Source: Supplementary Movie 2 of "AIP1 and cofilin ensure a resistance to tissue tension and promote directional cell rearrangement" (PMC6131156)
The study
The authors image the living Drosophila pupal wing epithelium, which is stretched along its proximal-distal (PD) axis while cells change neighbours. They test what actin interacting protein 1 (AIP1), a cofactor of the actin-severing protein cofilin, does in this process.

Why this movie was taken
It is one of a pair of recordings that follow AIP1 over time at individual anterior-posterior (AP, roughly vertical) cell junctions, so that junctions with different behaviour can be compared. The wing is wild type. Endogenous AIP1 is tagged with GFP; Dα-catenin-TagRFP marks the adherens junctions and so outlines the cells. The same field is shown twice: top, AIP1-GFP alone (grey); bottom, merge of AIP1-GFP (green) and Dα-catenin-TagRFP (red). The printed clock runs from 24:28 to 26:58, apparently hours:minutes after puparium formation, over 76 frames (about 2 min apart, if evenly spaced). Scale bar 5 µm.

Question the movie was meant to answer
How do the AIP1-GFP signal along an AP junction and the length of that junction behave over time?

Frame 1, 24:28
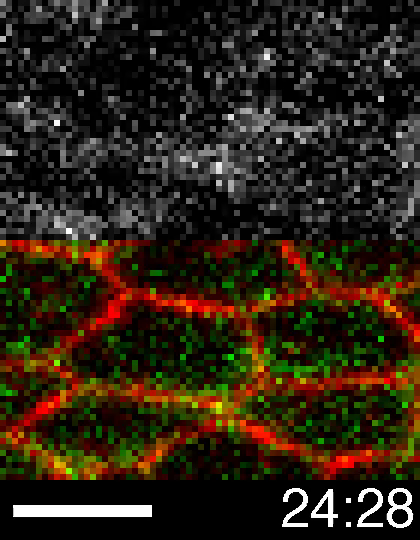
This tissue is a sheet of epithelial cells joined near their apical surface by adherens junctions, where cadherin and catenins link neighbouring cells to cortical actomyosin. At this stage the wing is pulled along its PD axis, and in this and other epithelia cells change partners by shortening one contact to a meeting point and growing a new one at an angle to it. That requires actin to hold under tension yet also turn over. Cofilin severs and disassembles filaments, and AIP1 enhances this, so AIP1-GFP shows where the turnover machinery gathers, though not how active it is. The recording asks whether AIP1 abundance tracks the length of an AP contact.

Here the cells are still joined in a continuous network and drawn out along PD, as Dα-catenin shows. Near the centre, two elongated cells share an AP contact of roughly 2.5 µm, marked by weaker Dα-catenin than many PD-oriented contacts; a short oblique contact links its lower end to another vertex. AIP1 is weak and patchy, modestly raised beside the lower half of the AP contact and strongest near that neighbouring vertex. With signal this close to noise, single bright pixels mean little, and one frame cannot say whether the contact is shrinking, growing or stable.

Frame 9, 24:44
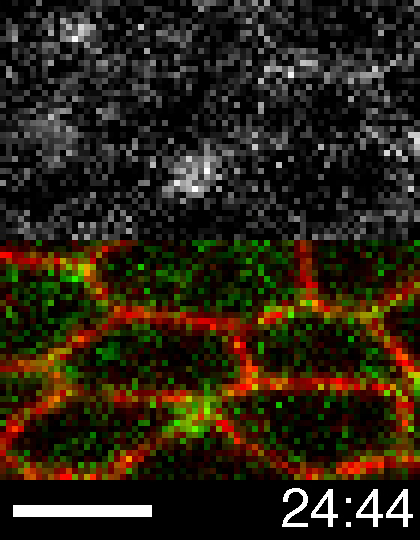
The AP contact holds without lasting shortening: it fluctuates between about 1.9 and 2.8 µm and is near 2 µm by 24:44. That difference is no larger than the changes between successive two-minute steps, so I would not yet call it shrinkage. The two elongated cells remain partners, and the short oblique contact below them persists.

AIP1 on the contact comes and goes within minutes. It is highest at 24:30 along the lower half and adjacent cortex, nearly gone at 24:34, almost back to its first level at 24:38, then low at 24:44, when Dα-catenin marks the contact clearly. The contact is, if anything, long during both peaks, so these swings do not announce shortening; they could be brief cortical actin remodelling, noise or small focus shifts.

The neighbouring vertex differs. Four cells meet there almost at one point, so the two lower cells barely touch, and at 24:38–24:40 the left and bottom cells may touch instead. AIP1 stays there throughout and is strongest at 24:40, as a compact cluster. Actin is probably turning over persistently where several cells' cortices meet, though AIP1 abundance alone cannot show severing.

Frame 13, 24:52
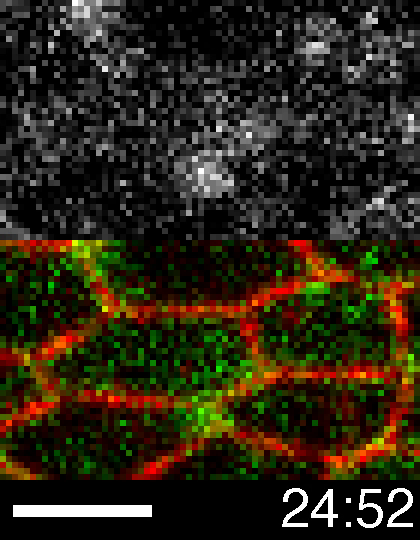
The AP contact is being held at roughly constant length rather than collapsing. It fluctuates between about 2 and 2.6 µm, is shortest near 24:50 and is back to about 2.5 µm at 24:52, so the slight loss suggested at 24:44 was not sustained. Both elongated cells remain partners, probably because pulling and resisting forces on their shared junction are still near balance.

AIP1 is remodelled faster than the contacts. The cluster at the neighbouring vertex fades almost completely at 24:48, then rebuilds by 24:52, which corrects my claim of steady retention: this vertex is a recurrent site. AIP1 also gathers at the lower end of the AP contact at 24:50 and persists there, weaker, at 24:52, with a diffuse rise in the apical region of the adjoining elongated cell.

The 24:50 gathering coincides with the brief shortening, but one pairing cannot establish a link. Local actin assembly could be recruiting AIP1, though noise or focus may contribute.

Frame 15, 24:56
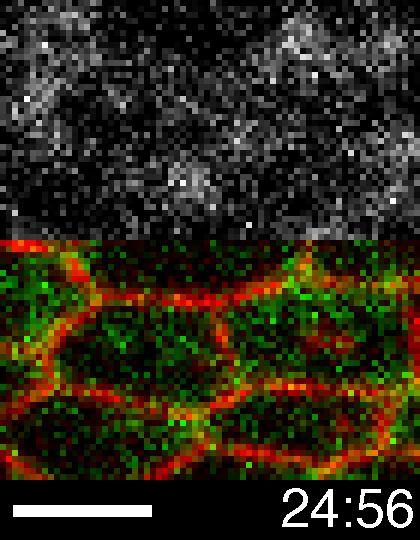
The AP contact stays intact and may be starting to lengthen. It is about 2.6 µm at 24:54, then reaches about 3.3 µm at 24:56, clearly beyond its earlier range. Its two elongated cells are still partners, so nothing suggests collapse, but one longer reading could be another fluctuation.

The "neighbouring vertex" has opened into a short AP contact. The four cells there met almost at one point until about 24:48; since 24:50 the two lower cells have shared a contact of about 1 µm, faintly marked by Dα-catenin, that separates two three-way junctions. The near four-way meeting has therefore resolved in the AP direction, with the two lower cells more firmly joined.

AIP1 there drops sharply at 24:54 and partly returns at 24:56, strengthening the case for pulsed recruitment. On the main AP contact, AIP1 remains modest, mainly toward its lower end, with no surge accompanying the extra length. It also rises at the proximal or distal ends of both elongated cells, probably reflecting local cortical actin turnover rather than a response confined to this contact.

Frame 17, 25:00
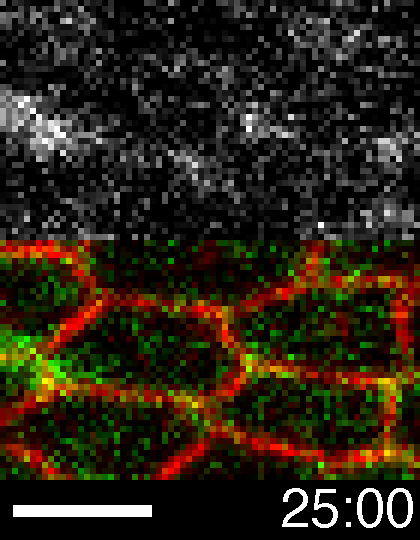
The AP contact gives back its extra length: it falls from about 3.3 µm at 24:56 to 2.8 µm at 24:58 and just over 2 µm at 25:00, so the possible lengthening was another fluctuation. Over the same four minutes its lower vertex moves up and the adjoining oblique contact lengthens from about 1.6 to 2.2 µm. The shared vertex is probably being pulled along the network, redistributing length between contacts. The two elongated cells remain partners, and about 2 µm only reaches the lower part of the earlier range, so this is not yet committed shrinkage.

AIP1 is sparse along the contact at 24:58, then gathers at its lower vertex at 25:00, as it did during the 24:50 shortening. That makes two coincidences, but the timing cannot show which comes first. Elsewhere, AIP1 peaks at the short lower contact at 24:58 and then thins to a streak, while the strongest accumulation builds at the far end of the left elongated cell. Actin remodelling therefore probably comes in local pulses across several junctions, not only here.

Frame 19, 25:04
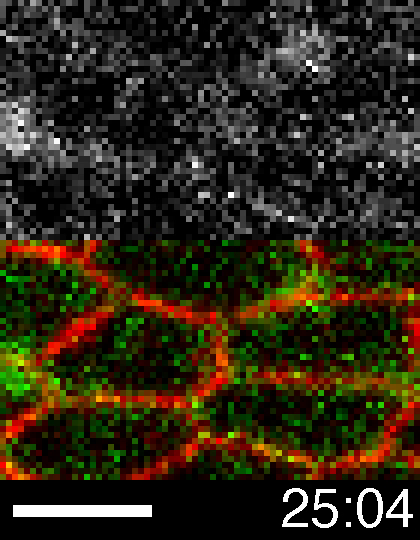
The AP contact stays near 2 µm from 25:00 through 25:04, so the two elongated cells keep their interface without further collapse or recovery. Its lower vertex shifts back toward the left cell and the adjoining oblique contact shortens from about 2 to 1.5 µm. The small AP contact between the two lower cells becomes clearer, at about 1.2 µm. The network is probably redistributing length between connected contacts without changing cell partners.

AIP1 spreads from the lower vertex at 25:00 into a broader patch at 25:02, against the contact's lower half on the right cell's side, then thins by 25:04. This rise and fall occurs at nearly constant length, which weakens any simple pairing of each AIP1 pulse with shortening. The patch's offset suggests, but cannot prove, cortical actin remodelling mainly in one cell.

AIP1 remains strongest at the left cell's far end, while another patch builds at a vertex above the right cell by 25:04, again showing activity beyond this contact.

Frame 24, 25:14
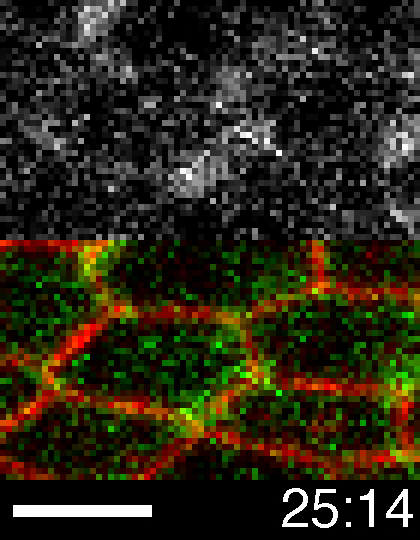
The clearest change is in the short AP contact between the two lower cells. It shrinks from about 1.2 µm at 25:04 to roughly 0.6 µm by 25:08–25:10, and at 25:12–25:14 its vertices can no longer be separated. Four cells now meet, or nearly meet, at one point. No new contact has formed, so this is at most the first half of a neighbour exchange and could still reverse.

AIP1 gathers at this site from 25:06 to 25:10, dips at 25:12 and is strong again at 25:14, extending onto the oblique contact. Actin turnover is probably high as the small interface closes, although crowding of several cortices could also concentrate AIP1.

The main AP contact carries its strongest AIP1 so far, about twice its usual level, gathered at its lower vertex at 25:10 and spread along it at 25:12. It shortens at the same time, from about 2.3 µm at 25:08 to 1.6–1.8 µm, then returns to about 2 µm by 25:14 as AIP1 falls. AIP1 and shortening rise together here, but the contact recovers rather than closing. The oblique contact doubles, to about 2.8 µm, so the network is also redistributing length, while AIP1 at the left cell's far end fades and its short AP contact there narrows to under 1 µm.

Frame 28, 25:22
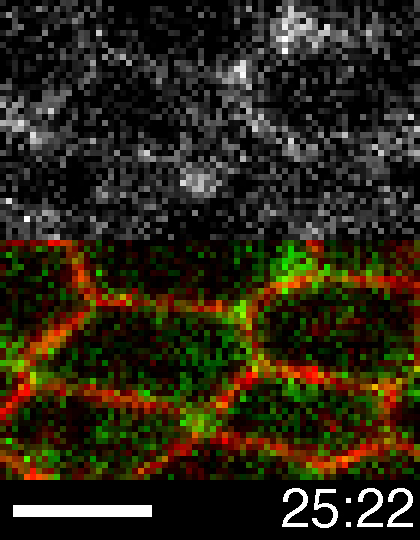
The small AP contact between the two lower cells reopens, so its apparent closure at 25:14 was reversible and no neighbour exchange followed. Its vertices are still hard to separate at 25:16; a contact of about 1 µm is visible at 25:18, but it shrinks again to under 0.5 µm by 25:20–25:22. The junction is therefore unstable rather than re-established. AIP1 concentrates there both near closure and after reopening, clustering strongly at 25:20. That fits repeated actin remodelling better than a signal of shortening alone, although weak Dα-catenin makes the ends uncertain.

The main AP contact reaches about 2.4 µm at 25:16, falls to roughly 1.7 µm by 25:20 and returns to about 2 µm at 25:22. AIP1 rises on its left-cell side at 25:18, during the shortening, then fades and reappears at the upper vertex as length recovers. AIP1 has now stayed unusually high on this contact since 25:10 while its length averaged only about 2 µm, yet it accompanies both directions of change. The left cell's far-end AP contact stays short, near 1 µm or less. A strong patch also builds in the cell above the right cell, so the pulses remain distributed across the tissue.

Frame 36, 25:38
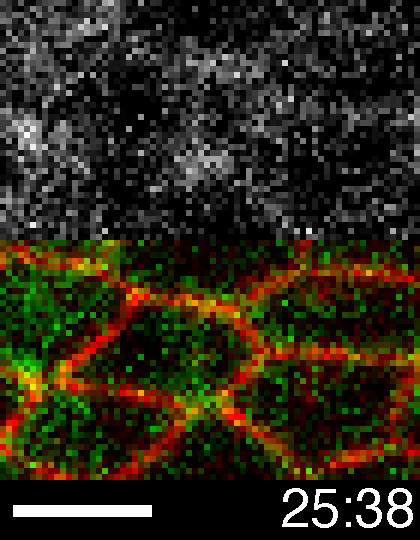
Two neighbour exchanges take place. At the small lower AP contact, the two lower cells still share about 0.7 µm at 25:24. The four cortices then meet almost at a point from about 25:26 to 25:32, and by 25:34–25:38 the left elongated cell and the cell at the bottom share a PD-oriented contact of about 1.1–1.4 µm, which separates the former lower partners. AIP1 fills this interface while Dα-catenin remains weak, so actin is probably being remodelled as the junction is rebuilt, though the contact is young and could reverse.

The second exchange is at the left cell's far end. Its AP contact with a distant neighbour, over 1 µm long at 25:18, closes by 25:26, barely reopens at 25:30, and is gone by 25:34. AIP1 accumulates there at 25:30–25:32 more strongly than anywhere earlier; the cell then withdraws, and a PD contact of just over 1 µm bridges the gap. In this tissue AIP1 and cofilin are known to promote actin turnover along shrinking AP junctions (PMC11496784), which fits, although crowding of four cortices also raises the signal.

The main AP contact persists, dipping to about 1.5 µm at 25:26, passing 2.5 µm at 25:28 and then staying near 2 µm. AIP1 surges along its lower half at 25:30 and then clears, with no lasting loss.

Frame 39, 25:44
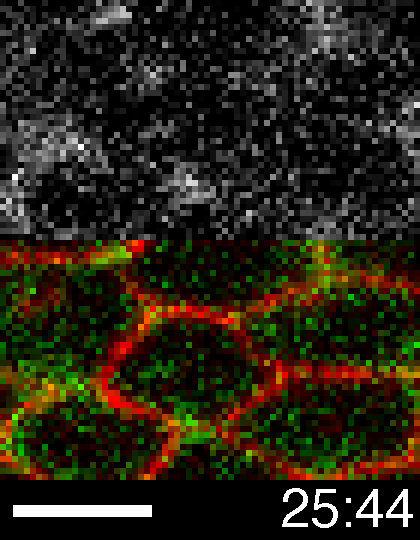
Both neighbour exchanges are being consolidated as the new contacts persist and grow along PD. At the left elongated cell's far end, the contact bridging its former meeting point extends steadily from about 1 to nearly 2 µm, so the cell's detachment from its distant neighbour now looks real. Its contact with the bottom cell lengthens less evenly, spreading to roughly 2 µm at 25:42 and settling near 1.7 µm. The left cell becomes more compact, losing about 1 µm along PD.

AIP1 stays enriched at the far-end contact. At the lower one it dips at 25:40, then returns at one end and later the other. Dα-catenin remains weak on both, so adhesion is probably still being assembled while actin is remodelled, although AIP1 could also be left over from the closing phase.

The main AP contact recovers to about 2.3 µm with little AIP1 along it, again within its earlier range; lengthening here needs no visible AIP1 surge.

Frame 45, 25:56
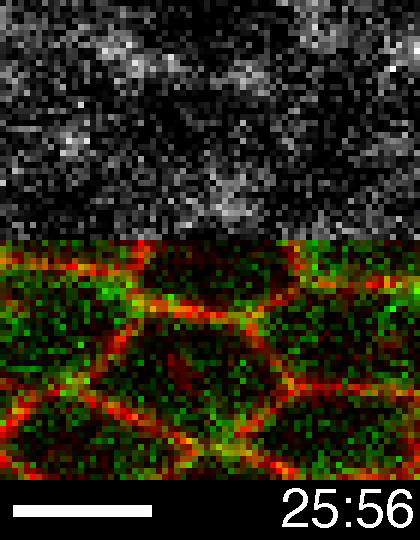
The new partnerships survive, but their contacts have stopped growing, so my 25:44 reading of steady consolidation was too strong. The left cell's contact with the bottom cell spreads to about 2.3 µm at 25:46, when AIP1 surges along it and the start of the oblique contact. AIP1 mostly clears within two minutes, and the contact then fluctuates around 1–1.6 µm. The bridging contact at the cell's far end shrinks unevenly to about 1 µm, as the cell re-extends by roughly 1.5 µm along PD. Tissue tension is probably stretching the cell again, partly undoing its withdrawal without restoring its old neighbour.

The main AP contact lengthens to about 3 µm by 25:48 and stays near 2.7–3.1 µm, its first sustained stay above the usual range. AIP1 remains sparse along it, gathering only at the upper vertex by 25:56, which strengthens the case that lengthening needs no AIP1 surge. AIP1 also builds beside the left cell's upper corner, where a short AP contact now looks shorter.

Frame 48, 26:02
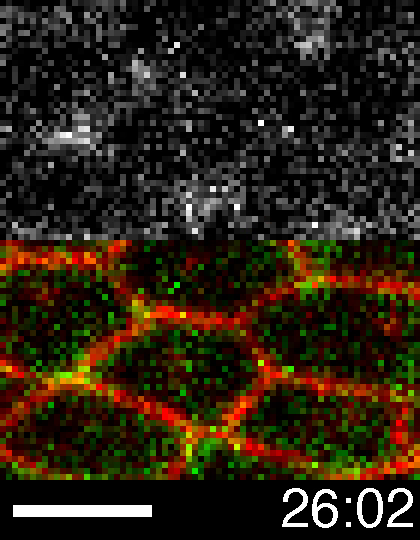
The main AP contact gives up its sustained extra length, falling from about 3 µm at 25:56 to 2.5 µm at 25:58 and roughly 2 µm at 26:02. That only returns it to its usual range, and both elongated cells remain partners. The oblique contact below stays near 2.5 µm, so it does not take up the lost length this time. Instead, the left cell shortens by about 1 µm along PD as their shared lower vertex moves inward.

AIP1 gathers over the upper half of the main contact at 25:58, then thins while shortening continues. A brief burst of actin turnover may have helped, but AIP1 also peaks at both rebuilt PD contacts at 25:58 without a matching collapse of either. It lingers as a streak at the left cell's far end, and the new partnerships hold.

The short AP contact at the left cell's upper corner lengthens from about 1 to 2 µm as nearby AIP1 clears, so its shortening at 25:56 was reversible.

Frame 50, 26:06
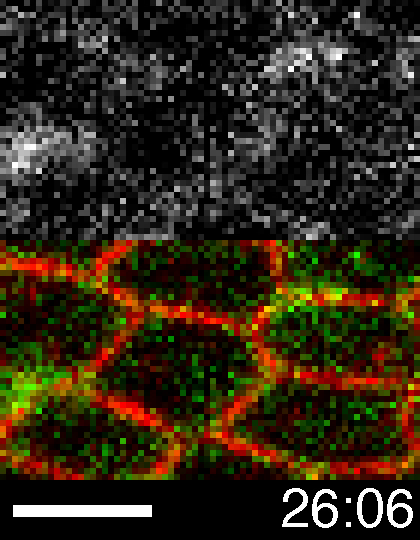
The main AP contact stays short without collapsing: it dips from about 2.1 µm to 1.6–1.7 µm at 26:04 and is near 1.8 µm at 26:06, within its earlier range. The oblique contact below it lengthens from roughly 2.5 to 3.1 µm while the left cell's PD length barely changes. Their shared vertex is therefore probably sliding along the network again, passing length to the oblique contact. AIP1 on the main contact rises only modestly and diffusely, so this low point comes without a surge.

The bridging contact at the left cell's far end regrows from about 1.3 to 2 µm, further supporting that exchange. AIP1 swells from a streak into a broad patch at its outer end by 26:06, probably reflecting actin turnover in several adjoining cortices. AIP1 clears from the lower rebuilt contact, which stays near 1.2 µm. Another pulse at the left cell's upper corner peaks at 26:04 and fades as AIP1 builds above the right cell.

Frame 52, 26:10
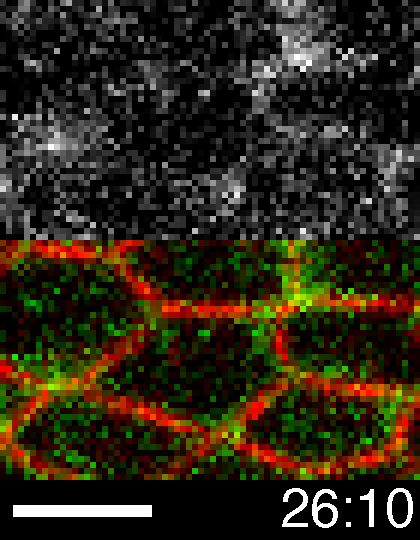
The main AP contact recovers from its low point, from about 1.7 µm to roughly 2 µm at 26:08, and holds there at 26:10. Its two cells remain partners, so another shortening fails to become collapse. AIP1 gathers at its lower vertex and streaks down the oblique contact at 26:08, then clears there and appears beside its upper half, mostly on the left cell's side. This recovery is accompanied by AIP1, unlike the earlier AIP1-poor lengthening, so AIP1 abundance still does not predict direction.

The larger change is just above, where the contact between the right cell and the cell above the left one shrinks from about 1.7 to 0.8 µm. AIP1 concentrates at its upper vertex and along the adjoining AP contact. Actin is probably turning over rapidly as these cortices converge, though crowding could contribute and no partner has changed.

Both rebuilt PD contacts shorten, the far-end one to about 1.5 µm and the lower one to about 1 µm, where AIP1 returns, so the new junctions remain adjustable.

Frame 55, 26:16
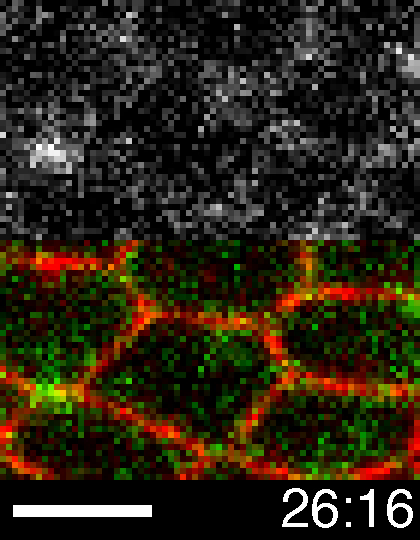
The short contact joining the right cell to the cell above the left one reopens, so its convergence at 26:10 did not lead to a neighbour exchange. It stays near 0.8 µm at 26:12, then lengthens to about 1.3 µm at 26:14 and 1.8 µm at 26:16. AIP1 remains concentrated around it at 26:12, then thins as the contact extends. Actin turnover was probably highest while the cortices were crowded, but the AIP1 loss could also reflect their separation.

The main AP contact holds near 2 µm throughout. AIP1 gathers at its upper vertex at 26:12 and then clears from the junction, leaving only a diffuse patch inside the left cell by 26:16, so this pulse accompanies no length change. The oblique contact stays near 3.1 µm.

AIP1 persists at the left cell's far-end contact, which fluctuates but reaches roughly 2 µm. At the lower rebuilt contact, AIP1 peaks at 26:14 and fades as the contact spreads slightly. Both new partnerships survive, and another patch builds at the right cell's far end.

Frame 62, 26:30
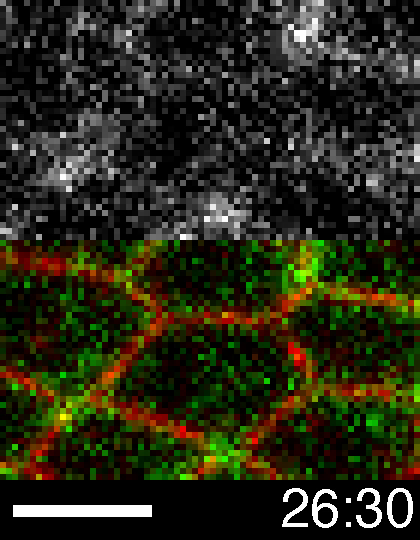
The main AP contact has lengthened and stayed longer, so its two cells are extending their interface rather than separating. It rises quickly from about 2 to 3 µm by 26:18 and then fluctuates between about 2.5 and 3.2 µm through 26:30, longest around 26:24–26:26. The oblique contact lengthens with it, to about 4 µm at 26:24–26:26, and then falls back to about 2.5–3.4 µm, so length is not simply passing between these two; the left cell stretches by more than 1 µm along PD at the same moment and then partly relaxes. AIP1 stays sparse along the main contact, apart from a diffuse rise on the left cell's side around 26:24, again showing lengthening without a surge.

The contact just above, between the right cell and the cell above the left one, shrinks again, from nearly 3 µm at 26:18 to about 1.3 µm from 26:26 to 26:30, without a change of partners. AIP1 pulses instead on the AP contact above the right cell, peaking around 26:20 and again at 26:30. It also flares briefly at the left cell's upper corner at 26:28, with no matching length change.

Both rebuilt contacts persist. The far-end one dips to about 0.8 µm at 26:26 and recovers to about 1.4 µm, while the lower one stays near 1.1–1.5 µm. AIP1 repeatedly concentrates at both, consistent with continuing actin turnover in young junctions; reversal remains possible.

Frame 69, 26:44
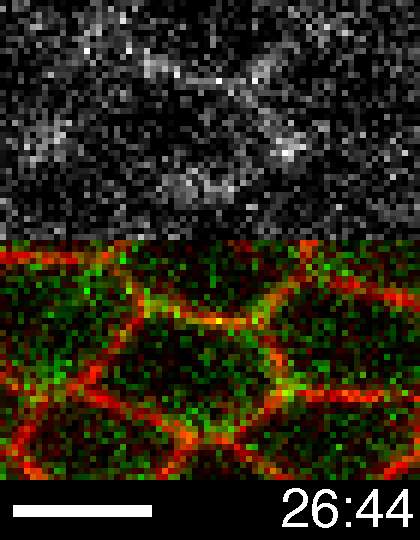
The lower rebuilt PD contact widens sharply, giving the left cell and the bottom cell a firmer interface, so the reversal I left open at 26:30 has not happened. It stays near 1 µm through 26:36, spreads to about 2.5 µm by 26:40 as AIP1 surges along it, then settles near 1.5 µm as AIP1 fades. Here AIP1 peaks with the contact open rather than crowded, so actin is probably being rebuilt as the junction extends. The oblique contact shortens from over 3 to about 2.4 µm, probably ceding length to it. The far-end contact holds near 1.5 µm.

The main AP contact fluctuates between about 2.2 and 2.9 µm, ending near 2.6 µm. It carries little AIP1 until 26:44, when signal gathers along it, peaks at its lower vertex and continues along the left cell's upper PD border. Meanwhile AIP1 clears from the AP contact above the right cell, and the short contact below that lengthens to over 2 µm. Whether the new accumulation precedes shortening is not yet visible.

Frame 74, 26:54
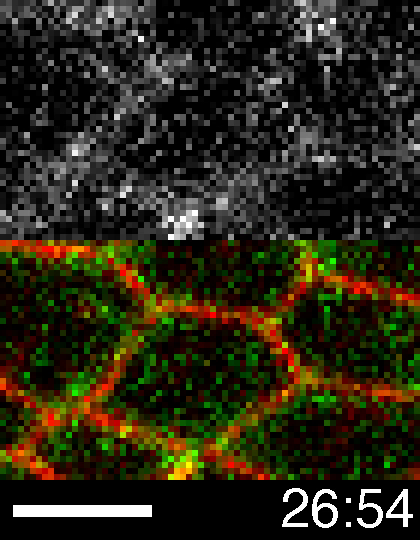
The AP contact gives a mixed answer to what follows the 26:44 AIP1 accumulation. It first stretches from about 2.7 to 3.4 µm at 26:46 as AIP1 leaves its lower vertex, then shortens to roughly 2–2.5 µm by 26:54. The result is within its earlier range, and both elongated cells remain partners.

The network is again redistributing length. At 26:46 the short contact above loses more than half its length, to about 1 µm, as the shared upper vertex shifts and AIP1 concentrates there. It then reopens beyond 2 µm while AIP1 clears, again consistent with turnover where cortices crowd. The oblique contact lengthens from about 2.6 to 4 µm as the main contact shortens.

The lower rebuilt PD contact carries strong AIP1 at 26:46–26:48 and fluctuates between about 1.1 and 1.5 µm, so the wider interface of the previous interval was temporary. By 26:54 AIP1 sits mainly at its end toward the lower left cell and runs down the border between that cell and the bottom cell. The bottom cell still separates the former lower partners, so the exchange holds.

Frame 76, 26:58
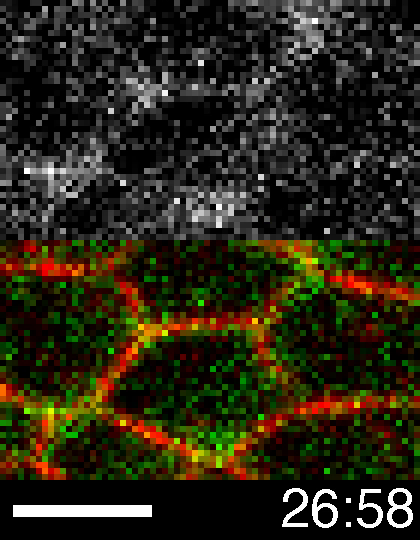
The AP contact ends the recording extended, not lost: it holds near 2–2.5 µm at 26:56, then reaches about 3.2 µm at 26:58, though weak Dα-catenin makes its lower end uncertain. AIP1 is only faint and diffuse along it. The oblique contact has already dropped from about 4 to 3 µm by 26:56, as the lower rebuilt contact briefly widens to 2 µm, so length is still probably passing around the network. That contact then narrows to little over 1 µm with AIP1 gathered on the left cell's side, while AIP1 also builds along the far-end contact as it extends to almost 2 µm. Both exchanges hold.

Over two and a half hours, the main contact fluctuated between about 1.5 and 3.4 µm without its cells separating, and was longest on average in the last forty minutes. AIP1 came in brief pulses that accompanied shortening, lengthening or neither. Its one long high spell, 25:10–25:22, fell when the contact was short, about 2 µm on average, but no closure followed. Across the whole recording AIP1 is only slightly higher when the contact is shorter, a tendency within chance, so its abundance does not predict this junction's length from one moment to the next. Actin turnover probably keeps such junctions adjustable, but testing that requires many junctions and loss of AIP1.

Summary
The pupal wing epithelium stays joined by adherens junctions while its cells change neighbours under PD tension. This requires cortical actin that holds yet turns over; AIP1 shows where part of that turnover machinery gathers, not how active it is.

From 24:28 to 26:58 the main AP contact between two elongated cells fluctuated between about 1.5 and 3.4 µm without their separating, and averaged longest, about 2.8 µm, at the end. Length probably passed between connected contacts at times as vertices shifted; the oblique contact below grew overall, from about 2 to over 3 µm.

Around this stable contact, two exchanges occurred. Below it, four cells met almost at a point until 24:48, opened into an AP contact of about 1–1.5 µm, nearly closed at 25:12–25:16, reopened briefly, and met at a point again from 25:26; by 25:34–25:38 the left and bottom cells shared a PD contact instead. At the left cell's far end, an AP contact of 1–2 µm was lost between 25:26 and 25:34 and replaced by a PD contact. Both new contacts fluctuated but persisted. AIP1 came in minutes-long patches, mostly at short, closing or newly rebuilt contacts.

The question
The file description says this recording shows a non-remodelling junction; the main contact fits that. There AIP1 was modest, about 1.5 times the field average, and pulsed without a firm relation to length. It was strongest at 25:10–25:12, during a dip to 1.6–1.8 µm, and stayed high to 25:22 while the contact averaged 2 µm. But it also peaked with the contact long (24:30, 24:38) and during recovery (26:08), and stayed sparse through lengthening (25:48, 26:18). Overall, AIP1 was only weakly higher at shorter lengths (rank correlation about −0.3, −0.1 once slow trends are removed), within chance.

The companion recording shows the contrast. Measured the same way, its AP contact shrank from 2.3 µm to closure while AIP1 rose from about 1.5–2 to about 4 times the field average (rank correlation about −0.6). Both closing contacts here tend the same way (about −0.5). This fits published work in this tissue, where AIP1 and cofilin promote actin turnover along shrinking AP junctions (PMC11496784). Any contact that becomes short also gains signal from crowded vertices, and each movie follows one junction, so many length-matched junctions are needed.

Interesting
1. The rebuilt PD contacts carried more AIP1 than other contacts of about 1.2–1.8 µm, but began poor in Dα-catenin (25:36–25:48). At the far end Dα-catenin mostly rose to the level of older contacts from about 25:58 while AIP1 stayed, so adhesion may be built after actin remodelling starts. In this tissue, myosin cables detach from the junction at reconnecting contacts and AIP1 lies between them (PMC11496784), which could explain the pattern. The lower site was already Dα-catenin-poor before its exchange, and focal depth could contribute. Test with z-stacks of E-cadherin, myosin and F-actin.

2. Contacts closed or nearly closed and then reopened (25:12–25:18; above the main contact, 26:10–26:16 and 26:46–26:54). Commitment may need something beyond AIP1 recruitment, such as sustained myosin pulling. Fairly sure of the reversals. Compare myosin and AIP1 in failed and completed exchanges, and count reversals after AIP1 loss.

3. AIP1 sometimes lay on one cell's side (25:02 right; 25:18 and 26:58 left), suggesting partners remodel their cortices independently. Low confidence at this resolution. Test with mosaic clones in which only one neighbour carries AIP1-GFP, or lacks AIP1.

